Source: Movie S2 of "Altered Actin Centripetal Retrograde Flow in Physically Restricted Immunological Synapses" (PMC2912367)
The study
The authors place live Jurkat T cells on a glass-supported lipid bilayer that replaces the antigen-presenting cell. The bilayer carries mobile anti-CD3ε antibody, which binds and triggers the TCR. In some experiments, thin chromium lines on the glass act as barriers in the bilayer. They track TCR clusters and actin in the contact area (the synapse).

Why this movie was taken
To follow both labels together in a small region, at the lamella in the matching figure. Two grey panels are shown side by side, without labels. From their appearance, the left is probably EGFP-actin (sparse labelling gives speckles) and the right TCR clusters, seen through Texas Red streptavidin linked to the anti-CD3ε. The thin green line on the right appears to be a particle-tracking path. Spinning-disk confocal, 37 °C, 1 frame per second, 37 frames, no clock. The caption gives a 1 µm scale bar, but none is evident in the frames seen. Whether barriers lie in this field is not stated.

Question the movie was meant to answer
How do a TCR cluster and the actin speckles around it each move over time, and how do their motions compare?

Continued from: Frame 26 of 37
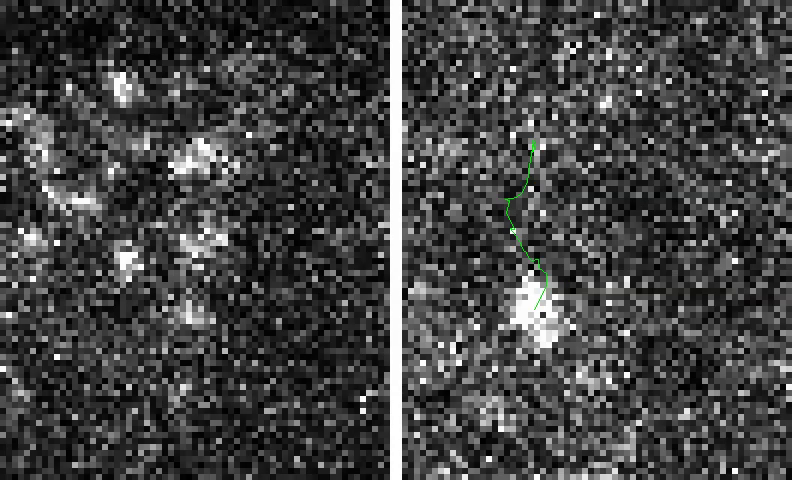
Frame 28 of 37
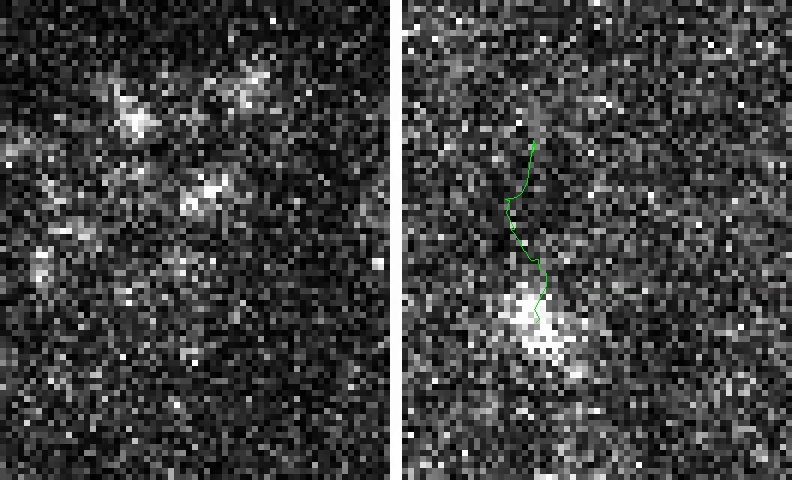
The TCR cluster slows again while the actin network flows past it. The cluster's track gains only about a fifth of a cluster length over two seconds, against roughly 0.35 to 0.5 for most nearby actin patches. The near-matched speed was therefore brief, as expected if adaptor contacts grip and then slip.

If the panels are aligned, the patch directly behind now overlaps the cluster's rear but has faded strongly while moving inward. Its arrival brings no sustained speed-up, so my suggestion of stronger coupling is weaker; filament loss may have removed attachment sites, making this an imperfect denser-actin test. The flank patch also breaks into scattered spots.

The track zigzags sideways, so the last turn may have been a shifting tracked centre rather than a real change of course. TCR signal then extends diagonally forward, perhaps as receptors are pulled unevenly.

Far upstream, the compact patch persists and moves inward, supporting real network, and another brightens beside it, probably through fresh assembly.

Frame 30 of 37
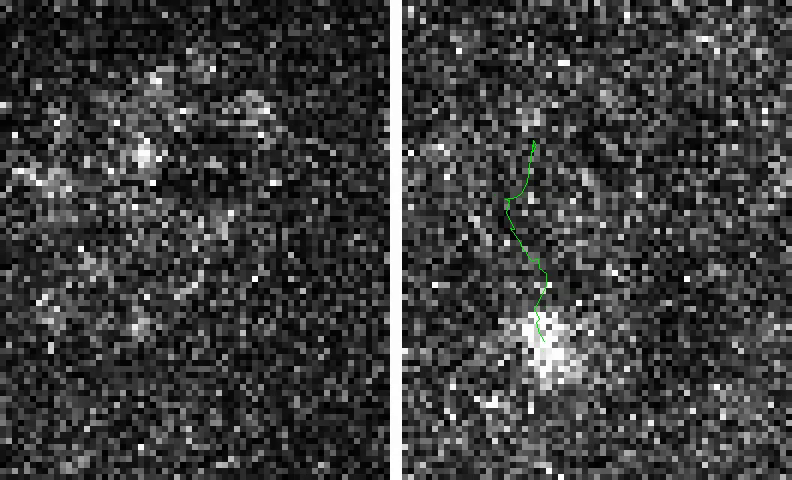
The TCR cluster follows the actin flow at a somewhat better pace, but still slips behind it. Over two seconds, its track gains roughly 0.3 of a cluster length inward, slightly more in the first second, while the network advances by about half. The flow has been quickening over the past several seconds and the cluster has quickened too, which fits frictional drag. The cluster's slight sideways drift again matches the network's, which supports reading the recent zigzag as a shifting tracked centre.

The cluster keeps its diagonal shape, its front and rear advancing about equally, although the faint tail at its leading end is lost. The diagonal extension I noted is therefore partly real, and shape change explains little of this step.

Upstream, a bright actin patch dims progressively as it moves inward, while a compact neighbour stays bright. Uneven loss favours local filament disassembly or dispersal over a focus change alone. If the panels are aligned, only a weak patch overlaps the cluster's rear, so the denser-actin test remains unresolved.

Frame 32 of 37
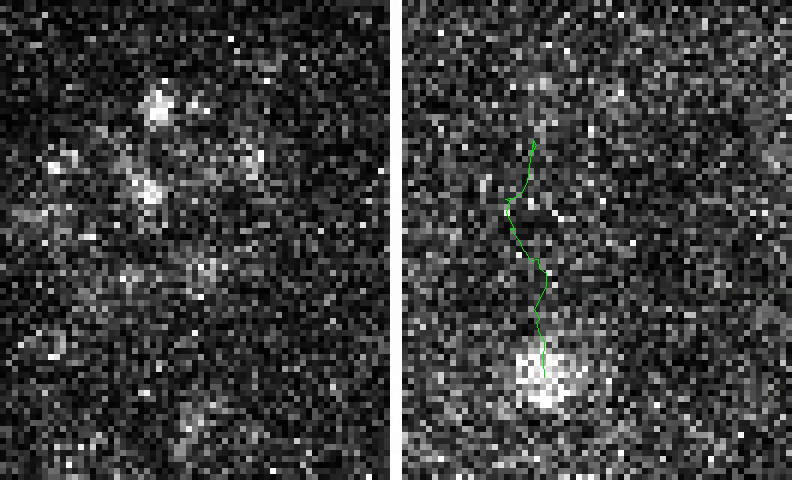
The TCR cluster speeds up and now nearly keeps pace with the actin network, which is itself flowing faster. The cluster's track gains about 0.6 of a cluster length inward over two seconds, split almost evenly and almost without sideways drift, and the upstream network also advances by about 0.6. That is about twice the network's speed some ten seconds ago, and its sideways drift has faded as well, so the cluster is matching a faster, straighter flow. Adaptor contacts are probably also slipping less for now, as in the earlier brief match. The cluster becomes rounder, with its rear advancing slightly farther than its front, so redistribution may account for a little of the gain.

If the panels are aligned, the weak patch at the cluster's rear has gone and little dense actin lies over the cluster. The speed-up therefore weakens the idea that denser actin is needed for better coupling; sparse or unlabelled filaments may suffice.

Farther upstream, a faint patch brightens within the first second, then stays bright while moving inward, probably through polymerisation or compaction near the cell edge, which has started to withdraw. A diffuse patch also emerges ahead and to one side of the cluster, possibly local assembly, though focus could contribute.

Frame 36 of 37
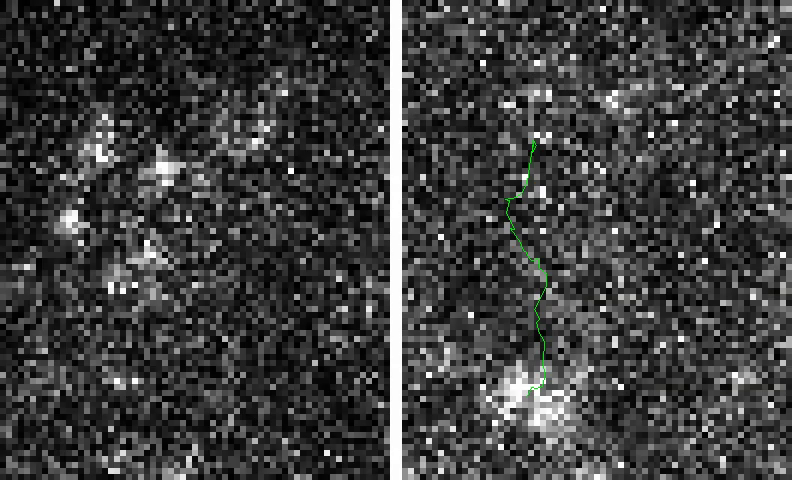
The TCR cluster loses its near-match with the actin network. Over four seconds its track gains only about a third of a cluster length inward, in the first and last seconds; in between it stalls and turns sideways by about a quarter. Upstream actin keeps flowing, covering about one full cluster length, so adaptor contacts are probably slipping freely again.

The turn coincides with the cluster reshaping: it stretches diagonally, then spreads into two unequal lobes, the brighter one at the rear on the side toward which the track bends. Upstream actin shows almost no sideways drift, so flow there does not explain the turn. Uneven pulling or arrival of nearby receptors could do this, and it shifts the tracked centre, so the turn need not be transport of the whole cluster.

If the panels are aligned, little dense actin lies over the cluster, much as during its speed-up, so local labelled density alone doesn't set the coupling. The actin beside the cluster is too faint to measure well and may flow more slowly than the network upstream.

The cell edge withdraws by roughly two-thirds of a cluster length while the network flows inward from it, a second retraction. The patches ahead and alongside the cluster fade, consistent with filament disassembly deeper in the synapse. Upstream, one patch fragments while two brighten and persist, probably turnover within the moving network.

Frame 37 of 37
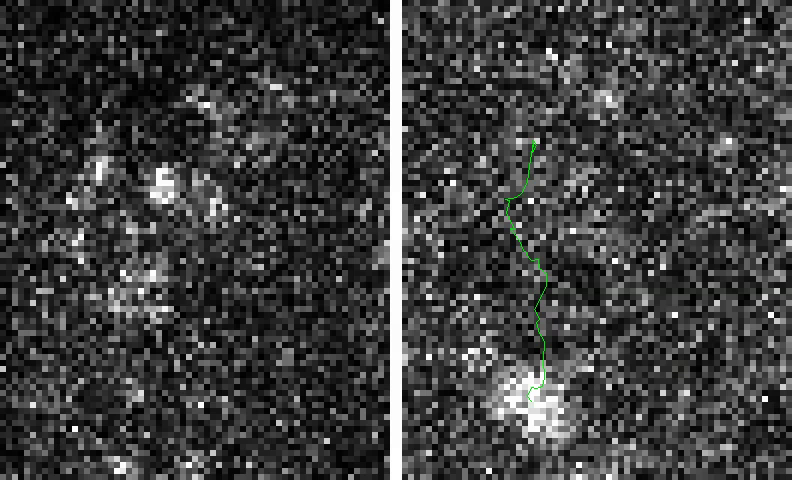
The TCR cluster stops turning sideways and inches inward, still behind the actin network. In this last second its track gains less than a tenth of a cluster length, while the upstream network advances by roughly 0.3. The cluster's two lobes also merge into one diagonal body that is bright toward its front. This supports reading the recent turn largely as receptor redistribution or noise shifting the tracked centre.

Upstream, one bright actin patch breaks into faint spots and the group ahead of it becomes diffuse, while a weak patch nearby brightens. Filament turnover is likely, but one second cannot exclude noise or focus.

Across the movie, the cluster travels about four of its lengths in nearly the same direction as the actin, a little under half the distance covered by the network. After the first ten seconds it tends to speed up and slow down with the flow, and its slower sideways drift largely follows the flow's, as in earlier work where cluster speed correlates with actin flow speed (PMC12936205). This fits slipping, frictional coupling rather than rigid attachment. What sets the grip from second to second remains unresolved, because labelled actin density does not track the cluster's speed and bilayer drag cannot be separated here.

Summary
In this T cell, the actin network flows from what is probably the cell edge toward the synapse centre (outside the field) and carries a TCR cluster with it. Actin patches appear at or near the edge, move inward and often fade, probably through assembly and disassembly along the way. From 0 to 3 s the patches move while the cluster barely does. From about 4 s, as dense actin overlaps its rear, the cluster follows, but by 6–8 s that actin slides over and past it, and by 10 s lies ahead. The cluster drifts to one side until about 9 s, then back the other way as the actin flow swings round. The flow slows from about 0.4 of a cluster length per second to 0.15 at 16–22 s, then recovers to 0.3; meanwhile the edge retracts by about one cluster length, re-advances from about 15 s, then retracts again from about 30 s. The cluster nearly keeps pace at about 22–25 s and 30–31 s, then slips again; its late turn (33–34 s) accompanies reshaping. By 36 s it has moved about four of its lengths. Adaptor proteins probably link receptors to actin through contacts that break and re-form, so the flow drags the cluster without holding it fast.

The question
The movie answers partly. Cluster and actin move in nearly the same overall direction, but the cluster is usually slower and less steady, covering about 45% of the network's summed inward distance. Frames 3–4 show actin moving past a nearly still cluster, frames 7–11 show a patch overtaking it, and frames 13–22 show the continuing lag. Frames 24–26 and 32 show brief near-matches, and frame 36 the renewed lag. The cluster's sideways drift mostly follows the actin's, reversing when the flow does (frames 8–13), and after the first ten seconds its speed tends to rise and fall with the flow. Rigid attachment is therefore unlikely; frictional coupling fits best. No chromium barrier crosses this field, so none explains the lag. With one cluster, noisy speckles, faint actin near the cluster late on and no visible scale bar, I cannot give absolute speeds. Panel alignment is assumed, and the movie cannot separate weak linkage from bilayer drag.

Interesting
First, the cluster's speed does not follow the density of labelled actin: it slows while dense actin passes over it (frames 7–9) and speeds up with little over it (frame 32). Linker engagement or unlabelled filaments may set the grip. Confidence is low to moderate; track many clusters with denser actin labelling and an adaptor marker, and vary bilayer viscosity.

Second, the cluster is steered by the flow: its sideways drift reverses at about the same time as the network's (frames 8–13). Exceptions, such as the turns at frames 25–26 and 33–35, may reflect receptor redistribution or local network structure. Confidence is moderate for one cluster; test whether turns match the local flow vector across many clusters, beyond randomised controls.

Third, inward flow is fast while the edge retracts (frames 1–10, 31–36) and slow while it advances (frames 15–25), and new actin patches appear mainly at or near that edge. Edge assembly may be shared between pushing the membrane and feeding the flow, or the whole margin may shift with contraction. Confidence is low to moderate; a membrane marker, single-molecule actin speckles, and Arp2/3, formin or myosin II inhibitors would separate these.

